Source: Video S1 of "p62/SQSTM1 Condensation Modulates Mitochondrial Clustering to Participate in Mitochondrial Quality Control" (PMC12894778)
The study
The authors use cultured cells and a light-controlled form of p62, an autophagy receptor linked to ALS/FTD, to study how p62 behaves in cells and what this means for damaged mitochondria.

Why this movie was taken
It is a basic test of the light-controlled tool. Live HEK 293 cells (cell line taken from the matching figure) were transfected for 24 h. Left panel, labelled CRY2-mCherry: control, the light-sensitive Cry2 domain with mCherry alone. Right panel, labelled opto-p62: Cry2-mCherry fused to p62 lacking its N-terminal PB1 self-association domain. Cry2 responds to blue light (488 nm); mCherry, imaged at 561 nm and shown in grey, reports where each protein is. A blue-light phase is followed by a phase without it, labelled "recovering". The printed clock, in min, reads 00;00 in the first frame and 10;01 in the last; whether it restarts for recovery is not stated. No scale bar is visible in the first and last frames.

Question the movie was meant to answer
Does the distribution of each protein change during blue light and after it is withdrawn, and do the two proteins differ?

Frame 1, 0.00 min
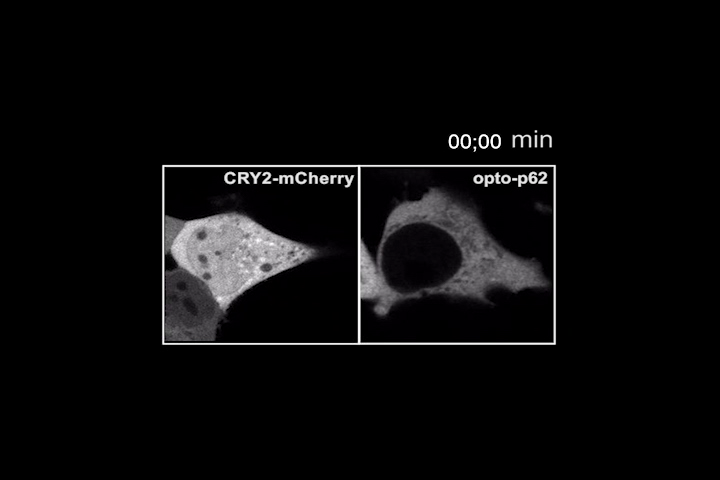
The system is a light-operated version of p62, the receptor that links ubiquitin-tagged cargo, including damaged mitochondria, to LC3 on forming autophagosomes. Native p62 self-associates through its PB1 domain, and the resulting multivalency strengthens its binding to ubiquitin and LC3. Opto-p62 lacks PB1, so Cry2, which oligomerizes in blue light and relaxes over minutes in the dark in other work, should supply that self-association on demand. The experiment asks whether light alone assembles the protein, whether assembly reverses, and whether Cry2-mCherry without p62 does the same.

At the start, opto-p62 is dispersed: it fills the cytosol without distinct puncta, and the faint mottling is probably organelles excluding it. The nucleus is almost empty of it, consistent with a fusion too large to diffuse readily through nuclear pores and with p62's known nuclear export signal. Cry2-mCherry instead occupies both cytosol and nucleus, somewhat weaker in the nucleus, where the round dark areas are probably nucleoli. Dark cytoplasmic spots are probably vesicles or vacuoles. This control cell already has a few small bright spots beside the nucleus, perhaps mCherry accumulating in lysosomes or minor aggregates, so later puncta must be judged against that baseline. Its neighbour expresses much less, a reminder that Cry2 clustering depends on concentration.

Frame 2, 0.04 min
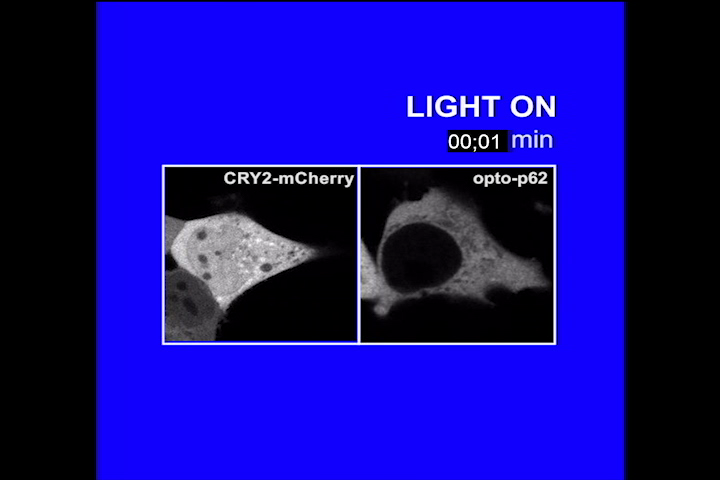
Blue light has just been switched on, as the "LIGHT ON" label shows, but this moment carries no fresh information about either protein: the image shown is the pre-light one, held under the label. Opto-p62 is therefore still seen dispersed through the cytosol and missing from the nucleus, and Cry2-mCherry with its cytosolic and nuclear pools and its few pre-existing bright spots.

Underneath, Cry2's flavin cofactor is probably already absorbing photons and switching the protein into its oligomerization-competent state. In other work, that step is fast. Clusters large enough to resolve come later, because activated molecules must first diffuse, collide and grow from small oligomers that still look like diffuse signal. The clock has advanced by only one count, about two seconds. This is therefore best treated as the starting point of activation, not as evidence that either protein fails to respond.

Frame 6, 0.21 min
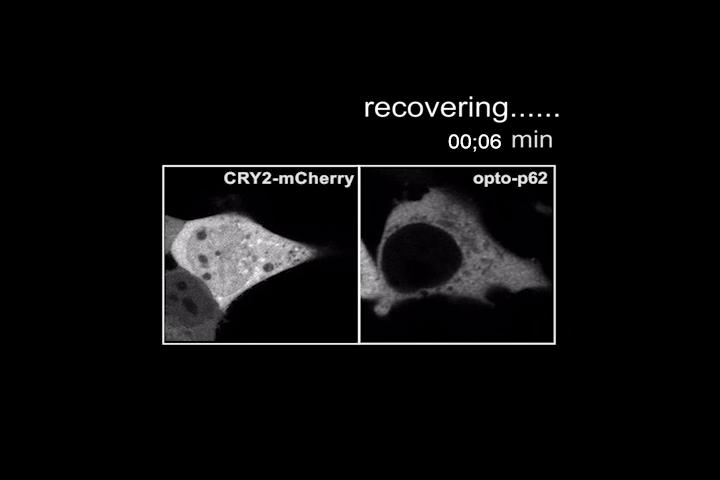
The blue-light pulse, shown for about 10 s, has ended, but opto-p62 has not yet assembled into visible clusters. The protein still fills the cytosol evenly and stays out of the nucleus. The clock does not restart at "recovering". The image was held throughout "LIGHT ON", so this is the first fresh view after activation.

Withdrawing light need not stop the response. In other work, photoactivated Cry2 stays oligomerization-competent for minutes, and after a single one-second pulse strongly clustering Cry2 variants took roughly half a minute to a minute to reach half-maximal clustering (PMC5601944). Opto-p62 may therefore already be forming oligomers too small to resolve, which could keep colliding and growing in the dark. A pulse too weak to trigger clustering would look the same at this point.

Cry2-mCherry also keeps its diffuse cytosolic and nuclear pools. Its bright spots beside the nucleus and the dark vacuole-like bodies have shifted slightly, probably through ordinary organelle movement, with no clear sign of new clustering. The two proteins do not yet differ in their response.

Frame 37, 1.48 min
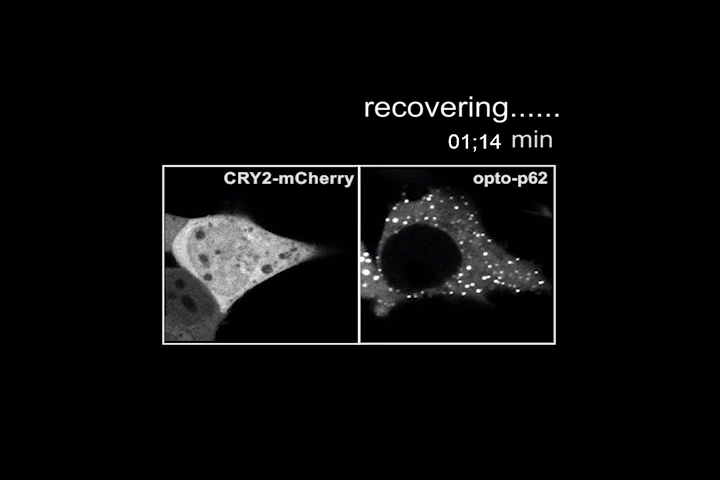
Opto-p62 has now assembled, and it did so after the light was withdrawn. Small puncta appear throughout the cytosol by about 0.4 min, multiply until about 0.9-1.0 min, then mainly enlarge and brighten. The diffuse cytosolic pool meanwhile falls by about a quarter, and by about a third in the brighter neighbouring cell, so the puncta are recruiting existing protein, too fast for new synthesis to explain. This weakens the idea that the pulse was too weak: activated Cry2 probably kept oligomerizing in the dark. Later growth could come from further recruitment or from fusion, which these frames cannot separate. The neighbour, with more protein, forms some of the largest puncta, consistent with concentration dependence.

Cry2-mCherry forms no comparable clusters, and its pre-existing spots become less distinct, perhaps through focus drift. Light-activated Cry2 alone is therefore insufficient here, as in other cells, where mCherry-tagged Cry2 clusters little and the fused partner strongly affects clustering (PMC5482817). p62's remaining domains probably help build the assemblies, but intact ubiquitin binding may not be essential: in the study's Video S2, two variants altered in the ubiquitin-binding UBA domain still cluster strongly. Whether these assemblies engage mitochondria or LC3 is not shown.

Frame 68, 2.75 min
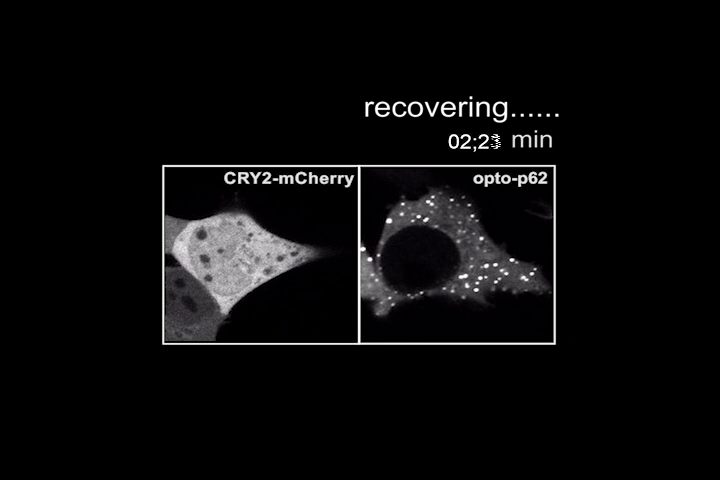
Opto-p62 is now consolidating what it has assembled, well over a minute into the dark. Visible puncta fall by about a quarter from their number at 1.5 min, mostly the smallest ones and especially near the upper edge of the cell, while the remaining ones are on average brighter and the share of protein held in puncta hardly changes. The diffuse pool does not brighten, so wholesale disassembly is not evident. Coarsening of this kind suggests that small assemblies fuse with larger ones or pass protein to them, although some may dissolve or leave the focal plane; their positions change too much between views to follow individual mergers. The neighbour also shows fewer large ones. Persistence fits Cry2's slow dark relaxation, and binding through p62's other domains may stabilize the puncta further.

Cry2-mCherry remains diffuse in nucleus and cytosol, so the control is not simply a slower responder on this timescale. Its dark cytoplasmic bodies rearrange toward the tapered end while those in the nucleus stay in place, supporting their identification as mobile vesicles and nucleoli, respectively.

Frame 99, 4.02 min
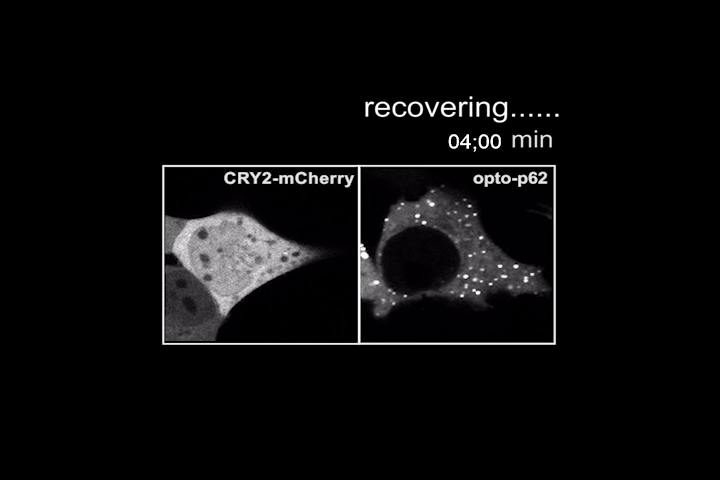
Opto-p62 remains assembled nearly four minutes into the dark, but its puncta are slowly becoming fewer, most clearly above the nucleus and in the tapered end of the cell. Coalescence probably contributes. Near the upper cell margin, neighbouring puncta repeatedly approach one another and end as one bright body with a small companion, and large assemblies come together in the adjacent cell. Contact without fusion would look similar at this resolution. If they do fuse, the assemblies are at least partly fluid, as p62 condensates can be in other work.

Not every loss is a merger. A large punctum at the cell's left edge blurs as it fades, which suits drift out of focus better than dissolution. The diffuse pool still does not clearly brighten, so little protein seems to be returning to the cytosol, although Cry2 has probably begun to relax.

Cry2-mCherry stays diffuse in cytosol and nucleus while its vesicle-like bodies keep moving, so the difference between the two proteins holds.

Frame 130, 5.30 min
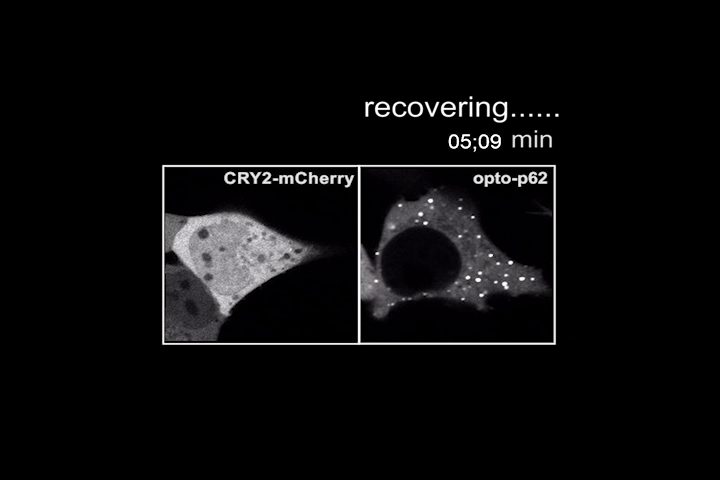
Opto-p62 is consolidating into fewer assemblies about five minutes into the dark. The small puncta thin out most, especially in the cytosol above and beside the nucleus, while large bright ones persist there and in the tapered end. Small assemblies dissolving first as Cry2 relaxes would explain this: in other work, small Cry2 aggregates dissociate within ten minutes in the dark while large ones can last an hour (PMC5601944). Fusion or transfer of protein from small assemblies to large ones could give the same pattern. The diffuse pool edges up by only a few percent, most in the tapered end, too little by itself to establish release.

Some losses are only apparent: the neighbour's largest puncta slip out of view at the panel edge, and a spot at the cell's upper left alternates between hazy and bright, as an assembly moving through the focal plane would. Close pairs near the nucleus do not always stay together, so contact alone does not prove fusion.

Cry2-mCherry remains diffuse in nucleus and cytosol. A few tiny bright specks are again visible beside its vesicles, consistent with its earlier spots having drifted out of focus rather than dissolved.

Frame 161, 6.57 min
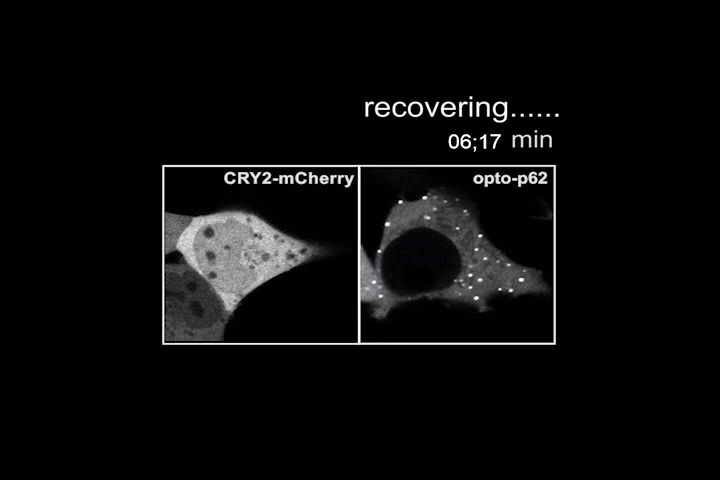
Opto-p62 is still assembled more than six minutes into the dark, but it is now visibly returning to the cytosol. Its puncta keep thinning, and the diffuse pool rises over the same minute, by roughly 6-8% above the nucleus and in the tapered end and by about a tenth in the neighbouring cell, though hardly at all between the nucleus and the tapered end. Loss of puncta together with a brighter pool fits partial release as Cry2 bonds relax; a slight change of focal depth could contribute. Larger assemblies are no longer spared: in the tapered end, the crowded bright puncta give way to fewer, mostly smaller ones, and a close pair above the nucleus stays together for a time and then dims rather than becoming one brighter body.

The hazy spot at the cell's upper left sharpens into a bright punctum, supporting the earlier out-of-focus reading and showing that apparent gains and losses can both come from vertical movement.

Cry2-mCherry still forms no comparable clusters. Its nuclear signal has slipped by about 8% from the start while its peripheral cytosol has not, so bleaching, focus or a slow shift between compartments is at work, none of which resembles clustering. Its cell shifts slightly and its vesicles rearrange beside the nucleus, probably through ordinary motility and trafficking.

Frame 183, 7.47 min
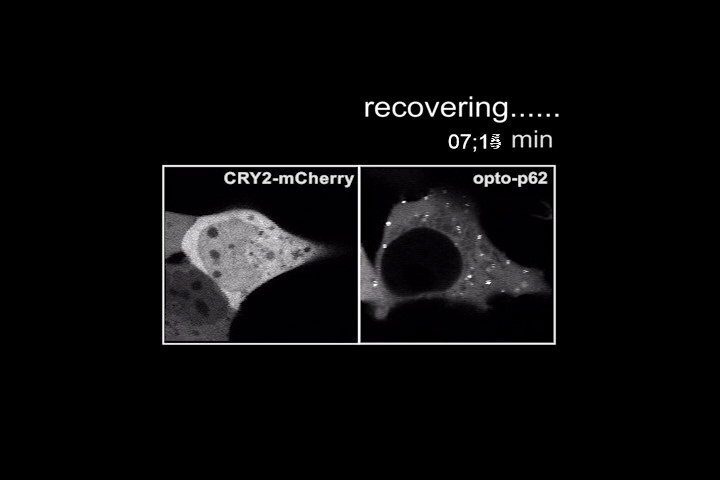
Opto-p62 assemblies keep thinning gradually past seven minutes in the dark, with no abrupt collapse. The number of puncta changes little, but the brightest are roughly halved and the share of protein held in puncta falls by about a third, so the surviving assemblies are mainly dimming. Losses are clear beside the lower right of the nucleus and in the adjacent cell, while others, such as the one at the cell's left edge, stay bright. Weakening Cry2 contacts probably contribute. The diffuse pool makes no further gain over this interval, so the protein leaving the puncta is not all accounted for in this plane.

Above the nucleus, several puncta gather and fade by about 7.27 min, but one is bright again by 7.4 min, so part of that fading was movement through the focal plane; no lasting brighter body forms, leaving fusion unproven. The split-looking puncta now are two video fields interleaved, not assemblies dividing. The survivors may be held partly by p62's other interactions, or simply by Cry2 that has not yet relaxed.

Cry2-mCherry remains diffuse in cytosol and nucleus. Its tiny bright specks come and go beside moving vesicles, resembling its pre-existing spots more than a late clustering response.

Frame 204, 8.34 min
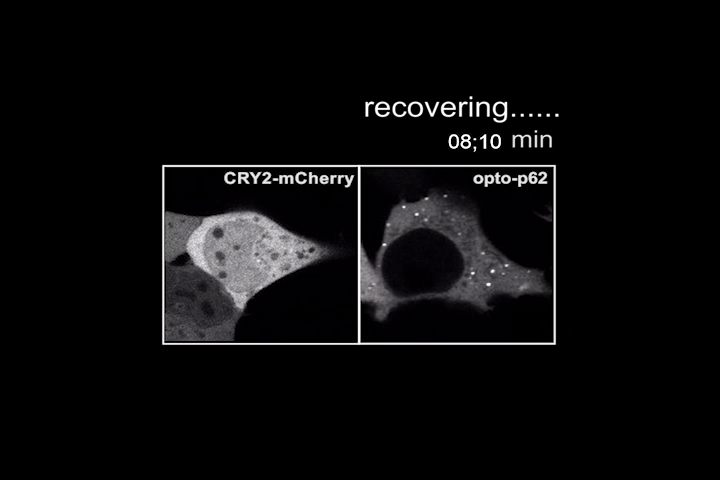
Opto-p62 assemblies are still being lost one by one more than eight minutes into the dark. The neighbouring cell's bright punctum has faded, and the tapered end, which still held several puncta around 7.8 min, is now nearly clear. Its last bright punctum is compact at 8.2 min and a blur at 8.34 min, too abrupt for dissolution, so it has probably left the focal plane. The bright left-edge punctum also dims from about 7.9 min, but bodies at that spot have repeatedly blurred and sharpened, so this too may be defocus. Compact puncta remain beside the nucleus and near the upper margin.

Gradual reversion of Cry2 probably removes bonds until each assembly can no longer hold together, with size and local binding partners setting when. Photobleaching alone fits poorly, because the diffuse pool does not dim in step; it stays a little above its level at the peak of assembly, consistent with partial return. Lysosomal degradation is also an unlikely main cause, since mCherry generally stays fluorescent in acid.

Cry2-mCherry stays diffuse in nucleus and cytosol. Specks reappear among the vesicles beside the nucleus, where its pre-existing spots lay, arguing against late clustering.

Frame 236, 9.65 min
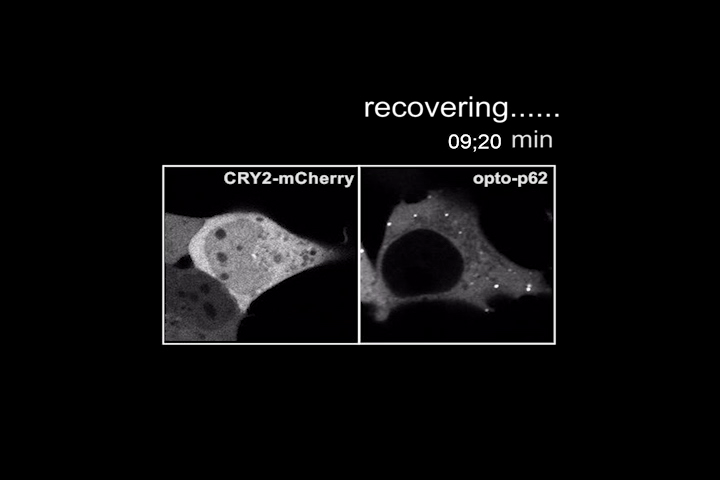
Opto-p62 is still partly assembled more than nine minutes into the dark, and recovery remains slow and uneven. The puncta between the nucleus and the tapered end have thinned to one bright body with a few faint ones, and fewer remain above the nucleus, although several there are still compact and bright. This fits a gradual loss of Cry2 bonds, with the survivors perhaps held by Cry2 that is still active or by p62's other contacts.

The tapered end brightens again: near its tip a faint spot becomes a bright body at about 9.25 min and resolves into a close pair by about 9.4 min, which stays. Without light, whole assemblies probably moved in along the cell or from another focal plane, rather than forming anew. The neighbouring cell also loses one punctum while another appears at its edge, so counts in one plane only approximate disassembly. The diffuse pool shows no further gain.

Cry2-mCherry remains diffuse; its specks beside the nucleus fluctuate among moving vesicles without becoming a widespread response.

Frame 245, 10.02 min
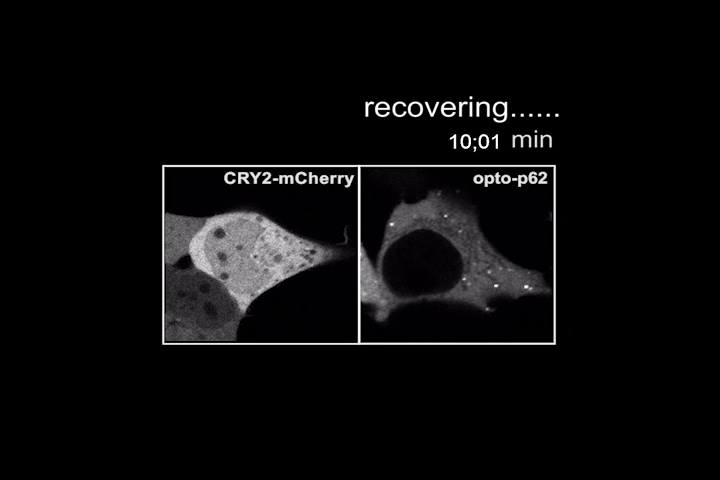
Opto-p62 has only partly recovered when the movie ends, about ten minutes into the dark. A scattered set of compact puncta remains, roughly a fifth of the early peak, and the diffuse pool stands slightly above its level at that peak in the main cell, by up to about 5% in most of the cytosol, and about a fifth above it in the neighbour, though both remain well below the start. The punctum above the nucleus fades steadily in place, as expected if Cry2 bonds are failing, though slow defocus could do the same. The left-edge punctum dims by 9.86 min and is bright again at 10.02 min, so it probably left the focal plane and returned. The neighbour's edge punctum disappears, while one beside the lower right of the nucleus comes into view. The close pair near the tapered tip touches, separates, and ends as one bright body with a small companion, leaving fusion unresolved.

Cry2-mCherry stays diffuse in nucleus and cytosol, with its nuclear signal now about 13% below the start and its peripheral cytosol unchanged. Together, the panels show that light-triggered assembly here requires the p62 portion and declines slowly in darkness. Some protein appears to return to the cytosol, but full reversal and any effect on mitochondria remain unshown.

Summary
Opto-p62 replaces p62's own PB1 self-association with Cry2, whose blue-light-driven oligomerization should supply the missing multivalency. Before light (0.00 min), opto-p62 is dispersed through the cytosol and excluded from the nucleus, while Cry2-mCherry occupies both. The pre-light image is held during the brief pulse (about 0.04–0.2 min), and the first fresh view shows no redistribution. Opto-p62 then assembles in the dark: puncta appear by about 0.4 min, multiply until about 0.9–1.0 min and enlarge to about 1.5 min as the diffuse pool falls by a quarter to a third, so existing protein is being recruited. Until about 2.8 min the puncta become fewer but brighter while holding the same share of protein, as in coarsening. They then decline unevenly, and roughly a fifth of the peak number remains at 10.02 min.

The diffuse pool refills only partly, mainly between about 5.3 and 6.6 min: it ends up to about 5% above its low in most of the main cell and about a fifth above it in the neighbour, still well below the start. This supports partial return of protein, probably as Cry2 relaxes, although some puncta also leave focus or perhaps merge. Cry2-mCherry stays diffuse; its nuclear signal slips by about 13% while its peripheral cytosol does not, from bleaching, focus or a slow compartment shift.

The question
The movie answers this partly: clearly for assembly and the difference between proteins, incompletely for recovery. Opto-p62 changes from diffuse (0.00 min) to punctate (1.48 min), with visible growth following the pulse; changes within the pulse itself are not shown. After withdrawal, puncta decline (5.30, 7.47 min) and the diffuse pool partly refills, but several puncta persist at 10.02 min. In the study's Video S2, wild-type opto-p62 becomes almost fully diffuse before its second pulse, so near-complete reversal is possible in another cell. Cry2-mCherry forms no comparable clusters; its few specks predate light. The proteins therefore differ, and the p62 portion is needed under these conditions. Few cells, one focal plane and unmatched expression limit generality; mitochondrial effects are not tested.

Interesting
1. Opto-p62 puncta grow after light ends. Activated Cry2 may keep colliding: in other work, Cry2 variants cluster over tens of seconds after a one-second pulse (PMC5601944). What p62 adds without PB1 is open; UBA binding to polyubiquitin is an obvious candidate, but the UBA-domain variants P392L and G425R still cluster strongly in Video S2. The timing is fairly certain, the mechanism a guess. Test: vary pulse length, delete UBA, or block ubiquitin activation.

2. Opto-p62 puncta disappear at different times, even within one cell. Size matters in other work, where small Cry2 aggregates dissolve within ten minutes and large ones can last an hour (PMC5601944); ubiquitin or LC3 binding might also stabilize some. I am confident that loss is uneven, but less about individual lifetimes, because the left-edge punctum repeatedly dims and returns (for example 9.86–10.02 min). Test: volumetric tracking with ubiquitin and LC3 markers, longer dark recovery, and mCherry bleaching controls.

3. Neighbouring puncta touch and sometimes end as one bright body (about 4 min), and early coarsening (1.5–2.8 min) fits fusion, but other pairs separate or fade (6.57, 10.02 min). They may be partly fluid, as p62 bodies can be (PMC5939046), or merely dock or share transport tracks. Fusion is uncertain. Test: fast volumetric imaging, photobleaching recovery within puncta, and microtubule depolymerization.

